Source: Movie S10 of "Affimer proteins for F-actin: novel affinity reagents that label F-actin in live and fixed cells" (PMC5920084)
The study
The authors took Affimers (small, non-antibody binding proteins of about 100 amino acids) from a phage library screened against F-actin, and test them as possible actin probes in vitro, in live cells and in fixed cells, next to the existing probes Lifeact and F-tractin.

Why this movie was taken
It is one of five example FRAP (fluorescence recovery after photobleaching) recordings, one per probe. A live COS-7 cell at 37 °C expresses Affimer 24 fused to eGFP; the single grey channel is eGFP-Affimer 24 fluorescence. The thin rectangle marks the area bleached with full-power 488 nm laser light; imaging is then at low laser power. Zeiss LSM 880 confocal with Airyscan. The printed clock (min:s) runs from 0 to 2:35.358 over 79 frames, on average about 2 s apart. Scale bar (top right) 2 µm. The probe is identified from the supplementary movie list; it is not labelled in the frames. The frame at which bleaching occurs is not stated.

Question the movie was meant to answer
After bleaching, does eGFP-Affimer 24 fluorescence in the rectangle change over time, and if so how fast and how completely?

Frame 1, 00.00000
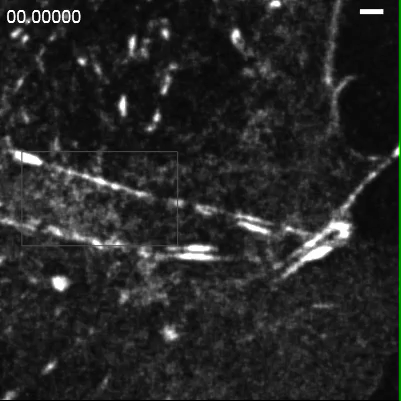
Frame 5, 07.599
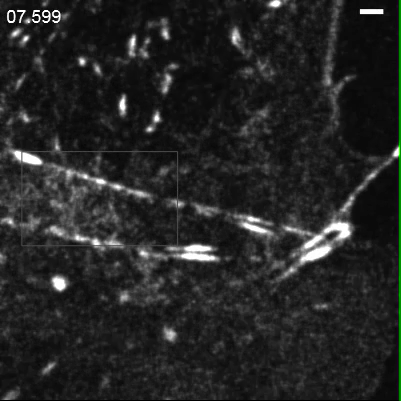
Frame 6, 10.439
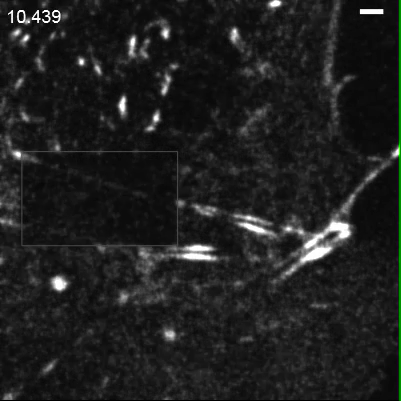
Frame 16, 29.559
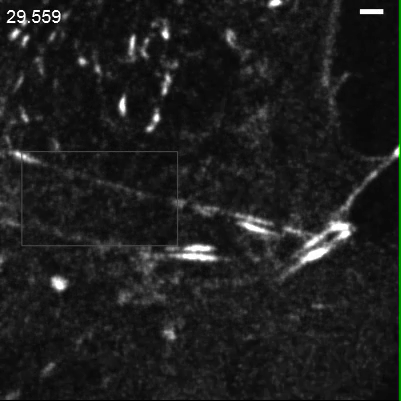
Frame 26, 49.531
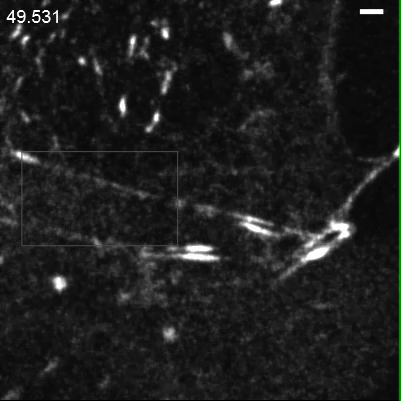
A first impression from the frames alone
Unbleached actin bordering the rectangle dims while the bleached side begins to recover. In frames 6-7 the unbleached haze and lower-fibre stub beside the boundary are still clearly bright, so the edge is a sharp step. By about frames 14-18 this strip has faded close to the level inside, and the step is nearly gone. The patch of meshwork below the rectangle stays easier to see. This looks like the reciprocal of recovery: bright Affimer leaves and bleached Affimer released in the rectangle binds in its place. If the loss is truly local, released Affimer rebinds within a micron or two before escaping (binding-limited effective diffusion), rather than mixing at once into a well-stirred pool. Recovery would then depend on bleach size, and correcting against nearby actin would overstate exchange. The notes found no inward front along the fibres, so this is a second and more sensitive test. Imaging bleach or defocus of this strip is an alternative.

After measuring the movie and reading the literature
Dimming beside the bleached box is cell-wide
In this one Affimer 24 cell the unbleached actin beside the bleached box does get dimmer, but haze many micrometres away dims by the same fraction at the same time, so the dimming is not evidence that the probe is exchanged locally.

The first reader saw unbleached actin beside the box dim while the box began to recover, and proposed that bleached Affimer 24 rebinds next door.

What could not be tested comes first: this is one cell and one bleach, with no second box size, no inverse FRAP and no unbleached control cell. The mechanism of exchange, and the cause of the cell-wide fall, stay open.

The dimming is real. Strip haze and lower-fibre stub fall to 0.84 and 0.82 of their just-after-bleach level by frames 16-20, but three distant haze regions fall to 0.81-0.85. Over 137 tiles, dimming is unrelated to distance. The haze within 2 µm of the box keeps as much signal as distant haze in 9 of 9 windows to frame 60. The edge remains about two-fold. This meets the reader's own refutation test, and spreading injected at 1 or 2 µm would have been plain. Against this, the left strip alone drifts a few per cent below far haze, and recovery of a stray-light halo at the border could hide a small loss. I therefore reject the proposed size of effect, not every small one.

The visual impression has a simple source: the strip fades with the cell while the box brightens. Far haze drops to 0.83 at the bleach, drifts to 0.71 and later overshoots. Imaging bleach, shared probe lost to at least 20 bleach cycles and focus change are candidates. Recovery inside shows no fall from edge to centre, which suggests fast mixing with unbinding setting the pace, an inference.

The paper plots box intensity only. Fig. 7, Fig. 8, the searched text and the movie list show no border profile.

One of three other measured FRAP movies does show border loss. In S9 (Affimer 14), near/far signal falls gradually to 0.80, 0.79 and 0.89 on three sides by about 100 s and rebounds by 200 s; all three lie below 15 of 15 control pairs. The fourth side goes the other way, where the bleach spilled past the drawn box, the bottom side is borderline in a second null, and the mesh shifts 1-2 px in late frames. Local rebinding, or spread of bleached actin itself, would both fit. It is a lead from one cell.

Nearest known: reciprocal dips in half-FRAP of condensates, and effective-diffusion theory.

Verdict: strip dimming confirmed; locality and the local-exchange reading not supported in this movie.

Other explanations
1. Local binding-limited exchange at the size proposed: about 5%. For: strip/far falls a few per cent. Against: no distance dependence, 0 of 9 windows with a ring deficit, other sides show none, and the injected effect would have been seen. Caveat: the border lost extra signal to stray bleach light (below); recovery of that halo would partly offset a small local loss.
2. Focus drift as the sole cause of the fall: about 10%. For: haze falls more than adhesions; late overshoot with puncta sharpness 0.70 to 0.19. Against: sharpness steady in frames 6-30, lateral shift 0.2 px or less. Axial drift has no direct test.
3. Imaging bleach as the sole cause: about 15%. For: about 4-5% whole-field loss over frames 1-5. Against: an abrupt step at the bleach, unequal loss (adhesion ratio 1.04 vs haze 0.83-0.85) and a later rise.
4. Stray bleach light at the border: shown, separate. Already in frames 6-8: 0.70 at 0.2-0.5 µm, 0.78 at 0.5-1 µm vs about 0.84 far; it does not grow.
Rivals 2 and 3 divide the unknown cause within my main reading, so the figures are not meant to sum to 100.

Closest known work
Nearest opened: PMC9758202 (passages). Same: reads exchange from a reciprocal dip in the unbleached side. Different: condensates and half-bleach, not actin probes. 
PMC8205911 (passages): effective-diffusion vs rapid-equilibration FRAP theory; covers the proposed mechanism. 
PMC9639824 (passage): rectangular FRAP of stress fibres with an effective diffusion term, for actin itself. 
PMC3415426 (passages): dividing by whole-cell signal can corrupt FRAP fits. 
PMC4446327 (passages): photofading correction by whole-image signal. 
PMC6451077 (abstract only): pixel-based FRAP with binding. 
Left as new: nothing in this movie. For S9, a transient border dip for an F-actin Affimer was not found in 6 searches of open titles and abstracts (37 are 7 in all, one of them on probe comparison); full texts of the wider literature were not searched.

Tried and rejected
Local loss in S10: distance bins, tiles, separate sides, injected control and late windows to frame 60. Lateral drift: 0.2 px or less to frame 26. Inward recovery front in S10: none; on the left, right and top the deeper bin gains slightly more than the edge bin (0.20/0.17, 0.21/0.17, 0.18/0.16), bottom equal. S8: border recovers with the box (ratio 1.28 at 0.3-1 µm); assumed background, so weak. S7: background over-subtracted, inside values negative; its numbers are not usable for size. S9 left side discarded for the bleach spill beyond the drawn box. An overlapping-strip null for S9 was replaced by a non-overlapping one; both are reported.

